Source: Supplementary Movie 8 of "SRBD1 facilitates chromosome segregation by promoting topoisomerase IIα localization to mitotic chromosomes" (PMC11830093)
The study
The authors tagged both copies of SRBD1, a little-studied protein with predicted nucleic-acid-binding motifs, with an auxin-inducible degron (mAID-mClover) in human HCT116 colon carcinoma cells. Adding the drug 5-Ph-IAA rapidly destroys SRBD1, so its role can be tested at chosen cell cycle stages.

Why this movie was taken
It belongs to a set combining SRBD1 loss with siRNA against condensin subunits; this is the non-targeting siRNA member. Degron clone 1 cells were transfected 48 h earlier, held in G2 with the CDK1 inhibitor Ro-3306 (16 h), given 1 µM 5-Ph-IAA for 1 h to degrade SRBD1, then washed and released into mitosis just before imaging. Red is H2B-mCherry, a histone that marks DNA. Single panel, live spinning-disk confocal, 60x objective. Per the methods, 12-16 planes 1 µm apart were taken every 2 min for synchronized cells; how planes were combined is not stated. No clock or scale bar is visible in the supplied frames.

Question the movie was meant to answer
How do the chromosomes behave as a cell lacking SRBD1, with control siRNA, goes through mitosis?

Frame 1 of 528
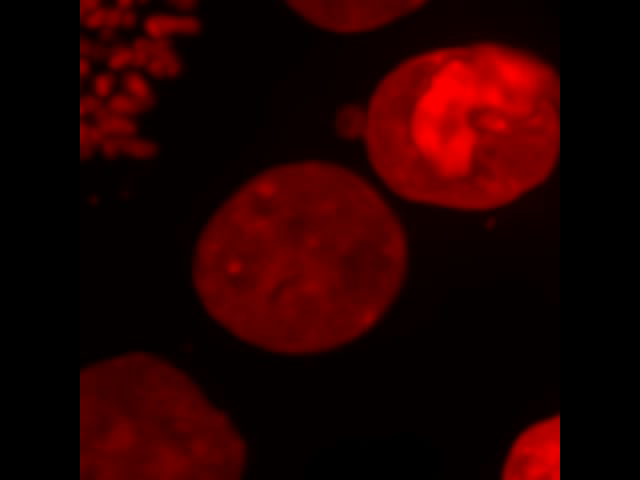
The central cell is still in a G2-like state, with its chromatin decondensed inside a smooth oval nucleus. H2B-mCherry is spread almost evenly, broken by a few compact foci, probably heterochromatin, and by darker areas that are probably nucleoli. The sharp, continuous outline suggests an intact nuclear envelope, although the envelope itself is unlabelled.

Ro-3306 held these cells at the G2/M border by blocking CDK1. Once it is washed out, active CDK1-cyclin B normally drives chromosome condensation and envelope breakdown. Condensins fold each chromatid into loops, with condensin II acting in the nucleus from prophase and condensin I gaining full access after breakdown. Topoisomerase II untangles the sister DNAs, cohesin holds sisters together until anaphase, and the spindle then pulls them apart. Here SRBD1 should already be degraded while condensin is left intact, so the movie tests whether chromosomes can still fold, resolve and segregate without SRBD1.

The release is not perfectly synchronous. One neighbour has already entered mitosis, its chromosomes condensed into many separate short rods, while other nuclei remain interphase-like. The bright cell beside the central one holds a dense, curved chromatin mass within diffuse H2B and has a small bleb; it could be mitotic, dying or two overlapping cells, and one frame cannot decide.

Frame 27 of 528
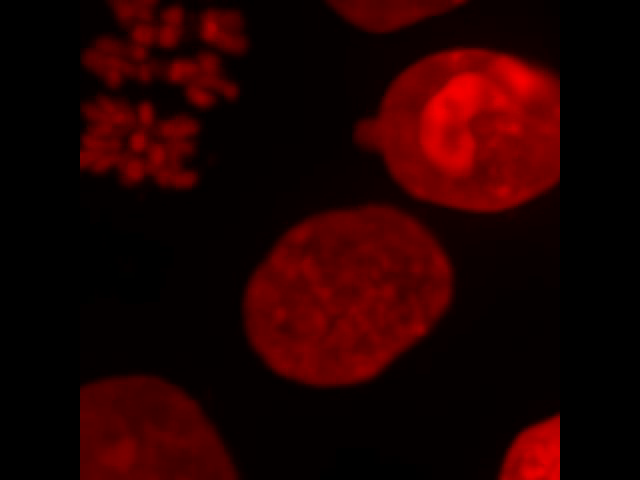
The central cell is starting to condense its chromosomes, which fits entry into prophase as CDK1 recovers from Ro-3306. Its even H2B-mCherry pattern gradually breaks into fine grains and short threads, most clearly late in the interval, while the large pale area, probably a nucleolus, becomes less distinct. The chromatin still fills a sharply bounded nucleus, so the envelope has probably not broken down. At this stage condensin II, already in the nucleus, is the likely main folding machine. SRBD1 loss therefore does not prevent compaction from starting, although this says nothing yet about whether sister chromatids can be resolved.

The mitotic neighbour's rods, now more fully in view, have gathered into loose clusters with gaps between them but no metaphase plate. They could be rearranging during prometaphase, but the cell is cut off and cannot show whether they are segregating. The bright cell keeps its dense curved mass almost unchanged, which makes ordinary mitotic progression less likely than a dying cell or overlapping cells.

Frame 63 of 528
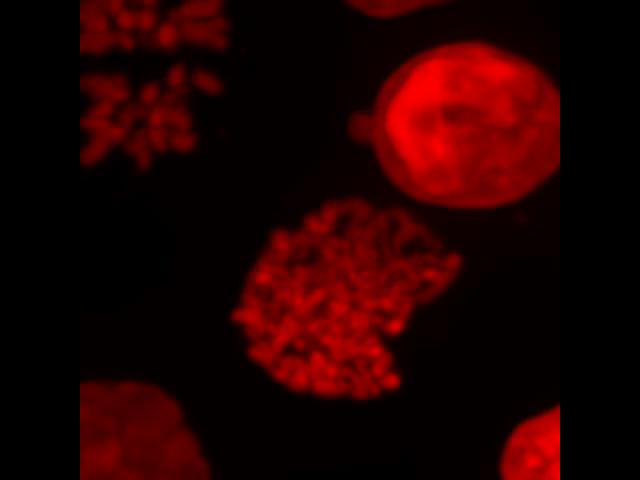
The central cell completes prophase and has probably just broken down its nuclear envelope. Its H2B-mCherry grain sharpens into distinct, winding threads separated by dark gaps, with the clearest change late in the interval. Active CDK1 should now be driving condensin-dependent folding, and breakdown would let condensin I join condensin II. Chromosomes can therefore individualize without SRBD1, though the threads are too crowded to tell whether their sister chromatids are resolved.

Before the threads are clear, one side of the nucleus dents inward, and the dent deepens into a notch. In other cells, dynein on the nuclear envelope pulls centrosomal microtubules into such folds and helps tear it, so an unseen centrosome may lie here. The smooth outline then turns knobbly as chromosome ends project, which fits loss of the envelope.

The bright cell's dense chromatin has spread through much of its body, so my "almost unchanged" no longer holds; rotation, overlap or degeneration remain possible. The mitotic neighbour still shows separate rods in loose groups, with no plate.

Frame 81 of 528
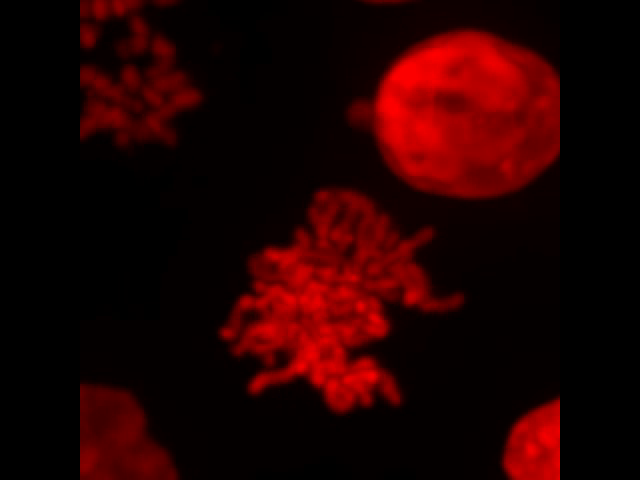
The central cell is now in prometaphase, and its envelope has almost certainly gone: the rounded boundary that held the chromosomes in frame 63 breaks up, first into separate lobes, then into a ragged mass with long arms reaching into the cytoplasm. Only three new images seem to span this change, about 6 min if the 2-min interval applies. Microtubules are probably capturing kinetochores and drawing them inward while arms trail or are pushed outward by chromokinesins, which would explain a crowded centre fringed by arms. Spindle and kinetochores are unlabelled, so this is inferred.

Without SRBD1, chromosomes can evidently thicken and become mobile. They remain long and flexible compared with the neighbour's short rods, as expected early in prometaphase before condensins finish shortening them. Paired chromatids cannot be reliably distinguished, so sister resolution remains untested.

The neighbour's rods regroup, briefly into a rosette-like cluster, without a plate. The bright cell's dense chromatin fills still more of its body, but its state remains unclear.

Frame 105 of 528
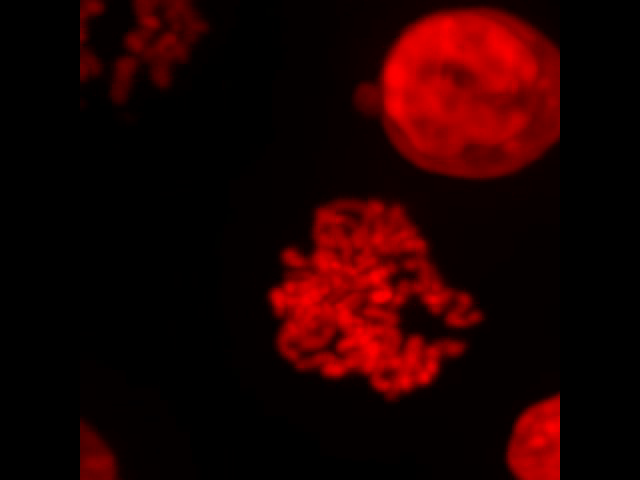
The central cell remains in prometaphase and is gathering its chromosomes. The long arms that reached into the cytoplasm shorten or fold back, two of them early on, and the ragged mass becomes a more compact, rounded cluster over four new images, about 8 min at the 2-min interval. Continued condensin-driven shortening, together with microtubules pulling kinetochores inward, would explain this, so axial compaction evidently proceeds without SRBD1.

A chromatin-free pocket deepens on one side, leaving a C-shaped cluster with chromosomes curving around the gap. A spindle pole probably occupies it: in other human cells, early prometaphase chromosomes often ring the forming spindle. The spindle is unlabelled, so a chance gap remains possible. No plate has formed, but it is too soon to call that a delay, and sister chromatids are still not distinguishable.

The bright cell's dense chromatin keeps reshaping, briefly with a scalloped edge, inside a rim of diffuse H2B, without resolving into chromosomes. The mitotic neighbour's rods regroup again, still without a plate.

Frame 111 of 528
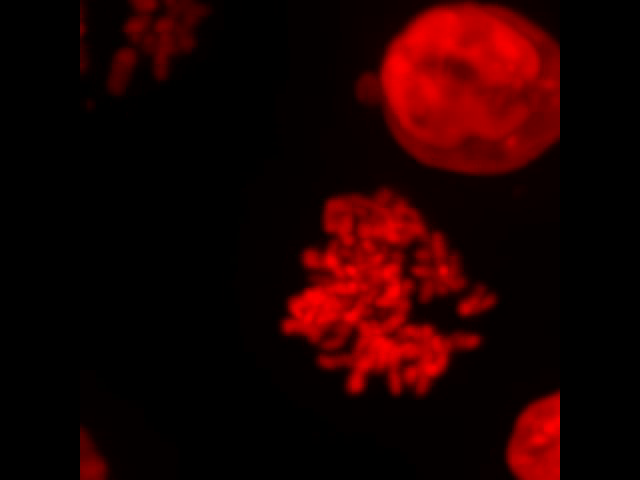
The central cell is still in prometaphase, and its chromosomes are becoming shorter, straighter and easier to tell apart. Only one new image seems to separate these frames, about 2 min at the stated interval, yet the winding threads and loops along the cluster's edge have given way to stubby, finger-like arms. Condensin I and II are probably still shortening the chromosome axes, so this step also continues without SRBD1.

The chromatin-free pocket persists and now extends as a cleft between the main mass and a group of short rods, while one chromosome, or a closely placed pair, stands alone at its mouth. Microtubules could be moving individual chromosomes around a forming spindle, with arms pushed outward, but cell rotation could also expose these gaps. That isolated body looks forked, which could be two sister arms, a bent chromosome or two neighbours, so sister resolution remains unproven. There is no metaphase plate yet.

The mitotic neighbour's rods also remain unaligned.

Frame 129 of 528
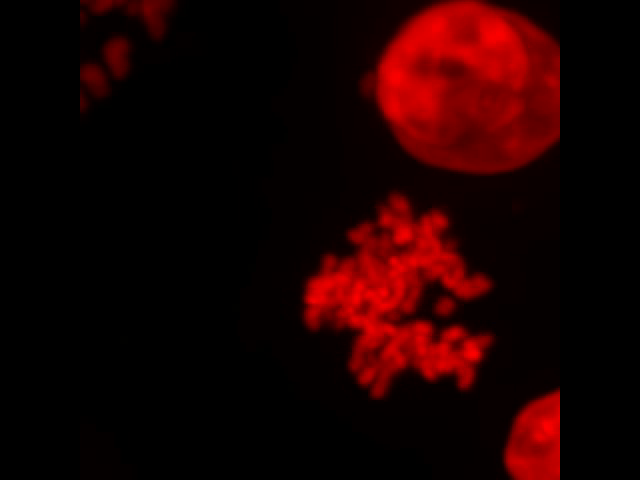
The central cell is still in prometaphase, its chromosomes shortening but not yet congressing to a plate. Over three new images, about 6 min, slender arms give way to stubbier, more crowded ones, and the cluster draws in by roughly 14% in area, as continued condensin activity would predict. A long arm stretches out midway and then shortens again, so arms are still flexible and being moved.

The chromosomes now curve in two limbs around the persistent pocket, which makes a spindle pole there more likely than a chance gap: in HeLa cells, early prometaphase chromosomes form a crescent with the centrosomes at its gap (PMC5832872). The group of short rods beside the cleft merges into one limb, and the isolated forked body first looks like a single oval, then appears to join that limb's tip. Its fork therefore cannot count as resolved sisters. A small body now in the pocket may be a chromosome seen end-on.

The lack of a plate roughly 20 min after probable envelope breakdown is not evidence of a delay caused by SRBD1 loss. HeLa examples align in about 24-36 min (PMC5832872), but the SRBD1-proficient cell given the same siRNA and the same release (Supplementary Movie 7) is also still an open rosette at this stage. The neighbour's rods remain unaligned.

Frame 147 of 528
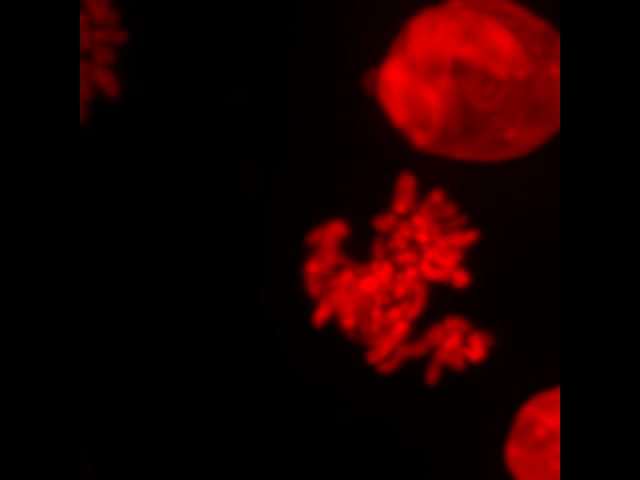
The central cell is still in prometaphase, and its chromosomes are spreading into separate groups without yet congressing to a plate. Over three new images, about 6 min, a second chromatin-free bay opens on the side away from the original pocket and deepens as a hooked limb curls around it. Two spindle poles could occupy these bays, with the mass between them at a future equator. Pushing on chromosome arms or cell rotation could also open them, so bipolarity remains a guess.

Meanwhile the limb beside the original pocket narrows, leaving a group of rods joined to the main mass by a slender link. That link could be one stretched chromosome, overlapping arms or tangled DNA. Parallel strands appear midway in this limb, but they could be neighbouring chromosomes as easily as sisters. The small body in the pocket comes and goes, so it is probably moving in depth.

Nearly 30 min after probable envelope breakdown, the cell is keeping pace with the SRBD1-proficient cell of Supplementary Movie 7, which is still a rosette at this age, and an SRBD1-proficient cell without siRNA (Supplementary Movie 1) also passes through lobed clusters with gaps. The scattered, lobed stage can therefore belong to this release protocol and need not reflect SRBD1 loss. The neighbour shows a cluster of splayed short rods, too cut off to reveal a plate.

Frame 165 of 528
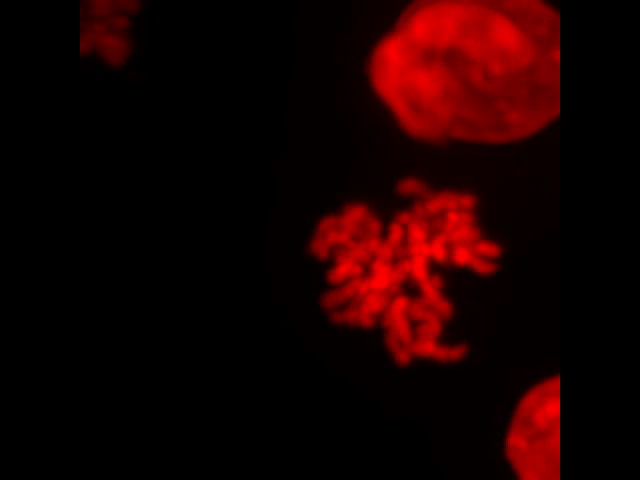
The central cell remains in prometaphase, rearranging its chromosomes without forming a plate. Over three new images, about 6 min, the rod group beyond the slender link first rejoins the main mass along a broad front. The link was therefore probably an overlap or a stretched arm, not a lasting tangle. Many arms then fan outward, and the mass ends as three lobes, one with a curved arm trailing from it.

The second bay shrinks to a cleft while the original pocket persists and widens, which weakens my guess that two opposed poles occupied these spaces. A spindle still being organised, unstable kinetochore attachments or simple cell rotation could all explain this.

Elongated strands lie side by side midway, and some appear joined at one end. They could be sister arms, but a folded chromosome or two neighbours would look similar, so resolution remains unsettled. About 34 min after probable envelope breakdown, with no anaphase, the spindle checkpoint is probably still active. That is not a visible delay: the matched SRBD1-proficient cell (Supplementary Movie 7) has no plate at this age either.

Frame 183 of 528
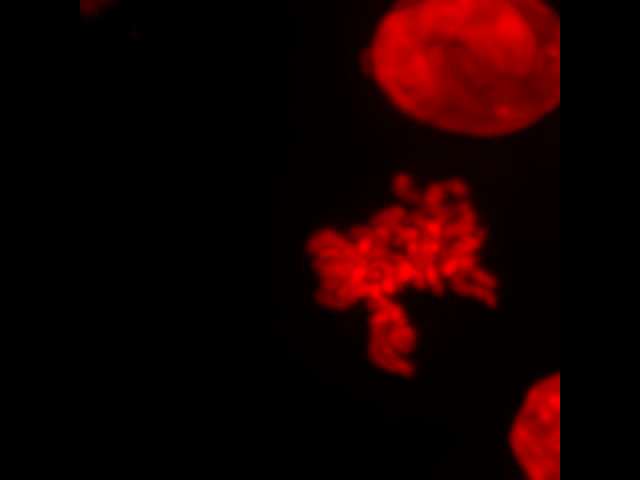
The central cell is still in prometaphase, but it is gathering part of its chromosome set together while another group stays outlying. Over three new images, about 6 min, the cleft between two of the lobes fills and they merge into a broad, irregular band. This could be a first attempt at a plate, or a tilted view of a rotating mass. The third lobe first thins to a few trailing arms, then ends as a clump joined to the band by a narrow neck, bordering the widened pocket. Uneven kinetochore attachment could leave such a group behind. The neck resembles the slender link that earlier opened into a broad front, so overlapping arms remain the simplest explanation, with a short-lived tangle possible.

At the band's edge, two parallel arms look like one rod midway and then separate again. Sisters lying side by side could do this when they turn, but so could neighbouring chromosomes. About 40 min after probable envelope breakdown, alignment remains incomplete and there is no anaphase; the matched SRBD1-proficient cell (Supplementary Movie 7) is likewise only beginning to collapse its rosette into a band at this age.

The mitotic neighbour has almost left view, its fate unresolved.

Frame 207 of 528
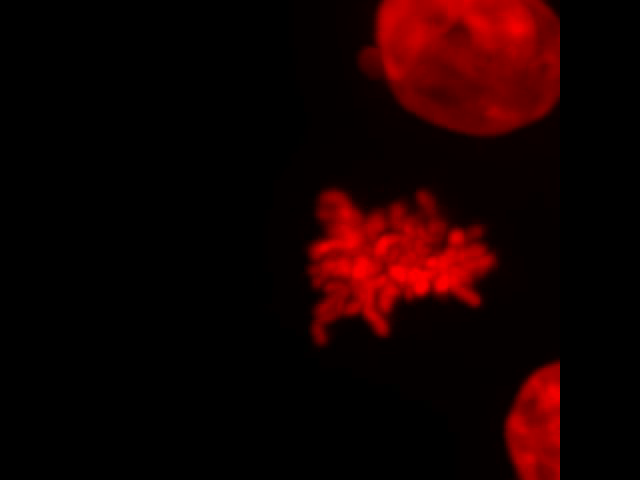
The central cell is bringing its outlying chromosomes back and gathering nearly the whole set into one broad band, the most plate-like arrangement so far. Over four new images, about 8 min, the narrow neck widens first as the clump moves against the main mass. Only a long arm and a short forked group then stick out, and these shorten or fold in as the pocket opens into a shallow edge. Late kinetochore capture followed by pulling toward the equator would explain this order, although rotation could contribute. The returning link has not held the clump away, which argues against a persistent tangle, though not against shorter-lived DNA links.

The band is still thick and ragged, with arms splaying from both faces and fanning at one end, so I would call it late prometaphase, not a settled metaphase plate. Congression is therefore possible without SRBD1, and at a normal pace for this protocol: the SRBD1-proficient cell of Supplementary Movie 7 also takes nearly 50 min from envelope breakdown to gather its chromosomes into a band. Some paired strands at the edges could be sisters, but resolution stays unproven, and no anaphase separation is visible.

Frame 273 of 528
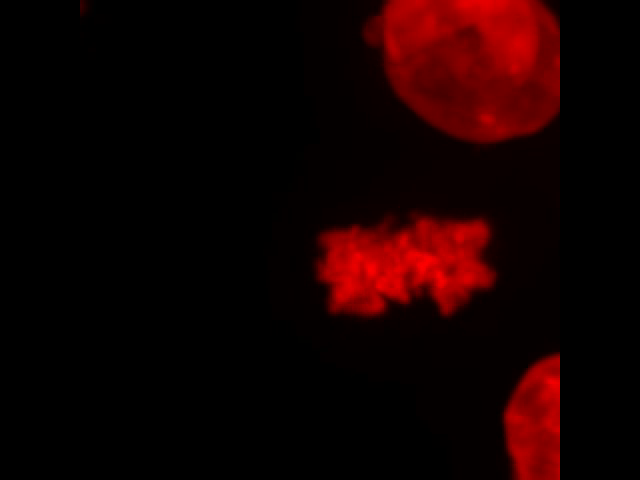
The central cell brings its last outlying chromosomes into a thick, bar-shaped plate, so it has reached late prometaphase or an irregular metaphase. The interval lasts about 22 min and ends roughly 70 min after probable envelope breakdown, but the band is already at its narrowest within the first third, near 56 min. It then briefly broadens, tilts and levels again, as if the unseen spindle were rocking. This lasting bar makes a bipolar spindle likely, so congression can occur without SRBD1. It is not slow: the SRBD1-proficient cell of Supplementary Movie 7 forms its bar at a similar age and holds it to nearly 80 min.

The plate remains ragged: groups of arms still protrude midway, and its ends stay thicker than its notched middle. Incompletely aligned chromosomes or entangled arms could cause this, but the control plate is ragged too and, before anaphase, about as thick. In the current frame individual rods blur into one another, through tighter packing, movement or focus. Two separating sets are not visible, so anaphase has not clearly begun and sister resolution remains untested. The checkpoint may still be waiting for stable attachments.

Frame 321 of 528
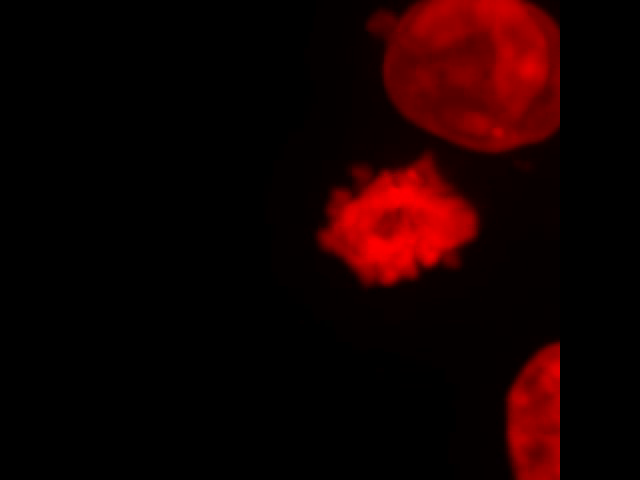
The central cell enters anaphase at the start of this interval, but its sister chromatids do not part. The compact bar abruptly widens along the spindle axis, by about 30% over roughly 4 min, and H2B-mCherry dims as the chromatin spreads. Thin strands then cross an opening hole, lying roughly across the old plate, as expected if kinetochores are pulling centromeres toward the poles while arms stay joined. The SRBD1-proficient cell of Supplementary Movie 7 opens in the same way, with a hole crossed by parallel arms, but nearly doubles its width within about 6 min and resolves into two sets.

Here the widening stalls instead. The strands thin out, the outline closes in, and the chromatin becomes a smaller, brighter ring fringed by arms, suggesting that the unseparated set is compacting as anaphase chromosomes do. Another SRBD1-depleted cell (Supplementary Movie 3) passes through the same stalled ring. A spindle tipped toward the viewer could also give a ring, but the widening and strands along the expected spindle axis make that less likely.

Anaphase probably begins about 72 min after envelope breakdown, close to the 75-80 min of the SRBD1-proficient cells in Supplementary Movies 1 and 7. The checkpoint was therefore probably satisfied on time, and the failure is in separating sisters. Entangled sister DNA fits best, though the links themselves are unlabelled and uncut cohesin would look similar.

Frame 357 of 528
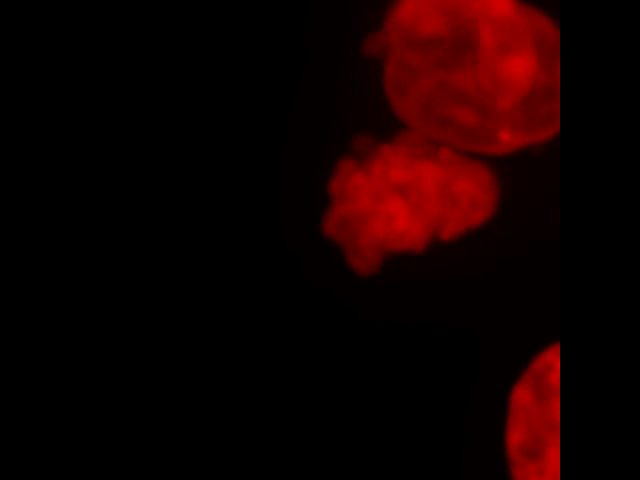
The central cell is leaving mitosis with its chromosomes still in a single mass, so it is passing from failed anaphase into telophase. Over about 12 min, the ring's hole fills in, and its crisp fringe of arms then softens into broad, rounded lobes. The mass swells by about a tenth as its mean H2B-mCherry falls by about a fifth, while the neighbouring interphase nucleus loses only a few percent. That combination suggests chromatin is decondensing as CDK1 activity falls and phosphatases reverse mitotic phosphorylation. The lobes could be chromosome groups beginning to acquire a nuclear envelope, but none is labelled.

No two sets move apart. By a similar time after anaphase onset, about 26 min, the SRBD1-proficient cell of Supplementary Movie 7 has two well-separated, similarly dimming sets, so the exit programme keeps time here although segregation does not. Topoisomerase II-depleted fly cells behave comparably, satisfying the checkpoint and exiting without delay with sisters still joined (PMC2525683). That supports sisters too entangled to separate over slippage past an unsatisfied checkpoint, although neither DNA links nor checkpoint proteins are labelled here. Overlap in depth could hide a partial separation.

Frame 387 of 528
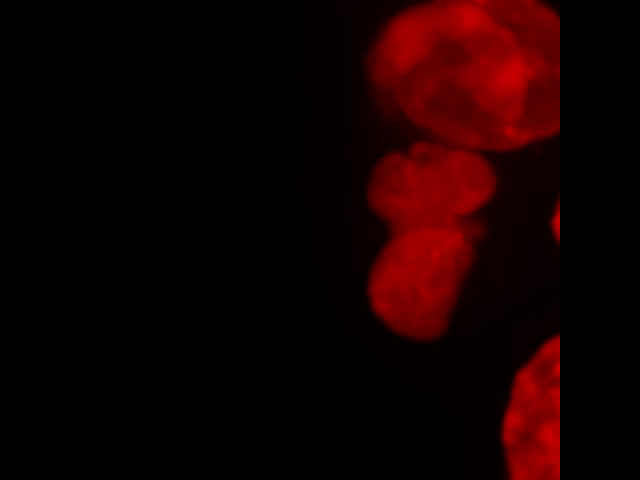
The central cell is now drawing its unsegregated chromatin out into two masses without cleanly separating them, as in telophase with massive chromatin bridging. Over about 10 min, the single mass changes little at first, then elongates as faint parallel streaks run along its length, as if DNA were being stretched. A waist forms and narrows, leaving two comparable lobes joined by a broad, dimmer band with a small tag at its side. The stretch runs roughly across the former plate, along the expected spindle axis, so late spindle forces and a cleavage furrow, both unlabelled, probably draw and squeeze the lobes apart.

This comes late, about 30-36 min after anaphase began; the SRBD1-proficient sets in Supplementary Movie 7 separate within about 10 min of that point. Another SRBD1-depleted cell (Supplementary Movie 3) also pinches a single mass into linked bodies at this stage. Overlap in depth could exaggerate the band, but its persistence favours entangled sister DNA, so resolution appears to fail without SRBD1 despite intact condensin.

Both lobes lose their chromosome texture, and the farther one rounds up smoothly late on, so decondensation and probably envelope reassembly proceed despite the bridge.

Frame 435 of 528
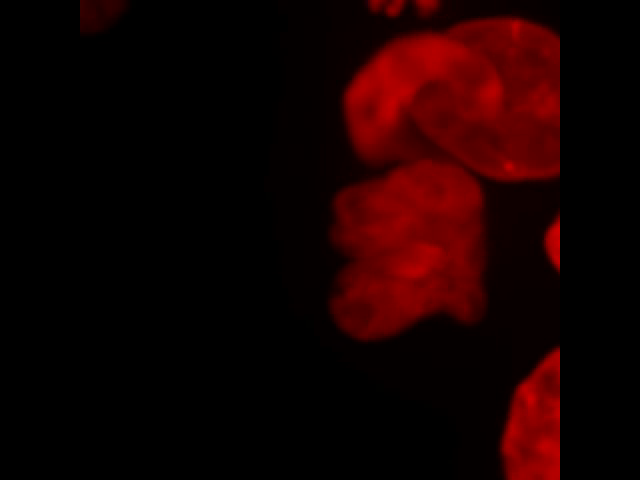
The central cell is finishing mitotic exit with its chromatin still unseparated. Over about 16 min at the earlier pacing, the two lobes draw back together instead of parting. The waist fills in, first on the side with the small tag, which is absorbed. The lobes then flatten into one broad, folded mass with a blunt prong. Its texture stays soft, and dark areas in the lobes could be re-forming nucleoli, so chromatin is probably decondensing into an irregular G1-like nucleus.

A furrow blocked by DNA may have regressed as spindle forces faded, leaving one cell with duplicated chromosomes. However, daughters also flatten and move together after normal division, and the bright central strip could be two nuclei overlapping. Without a membrane marker, cytokinesis failure is unproven, but the lack of clean separation strengthens the case for entangled sisters.

The bright cell now looks like two overlapping nuclei, a dense crescent sliding off a smooth oval, so my dying-cell preference was probably wrong.

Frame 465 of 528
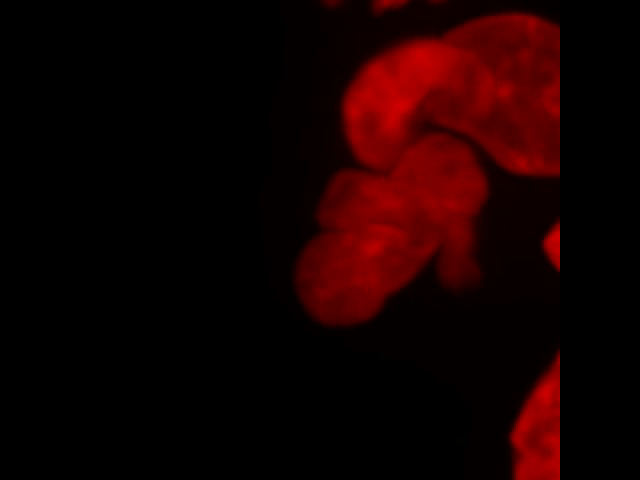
The central cell's chromatin is resolving into lobed, G1-like nuclear bodies that remain in contact. Over about 10 min, little changes at first. Then the lobe farther from the bright cell slides outward and rounds into a smooth oval, while the opposite lobe bulges toward the neighbouring interphase nucleus. The blunt prong lengthens, and a cleft cuts it off from the oval, leaving it attached to the other side.

The oval's edge can now be followed across much of the mass, with the bright strip along this border, as expected where two nuclei overlap. Two misshapen daughter nuclei therefore look likelier than the single fused nucleus I favoured, which weakens furrow regression. Still, no chromatin-free gap appears, so a DNA bridge could persist beneath the overlap. The prong may be trailing, unresolved chromatin wrapped into one nucleus, or simply a nuclear lobe. Such lobulation fits envelope reassembly around poorly separated chromosomes without SRBD1. Cytokinesis remains undecided without a membrane marker.

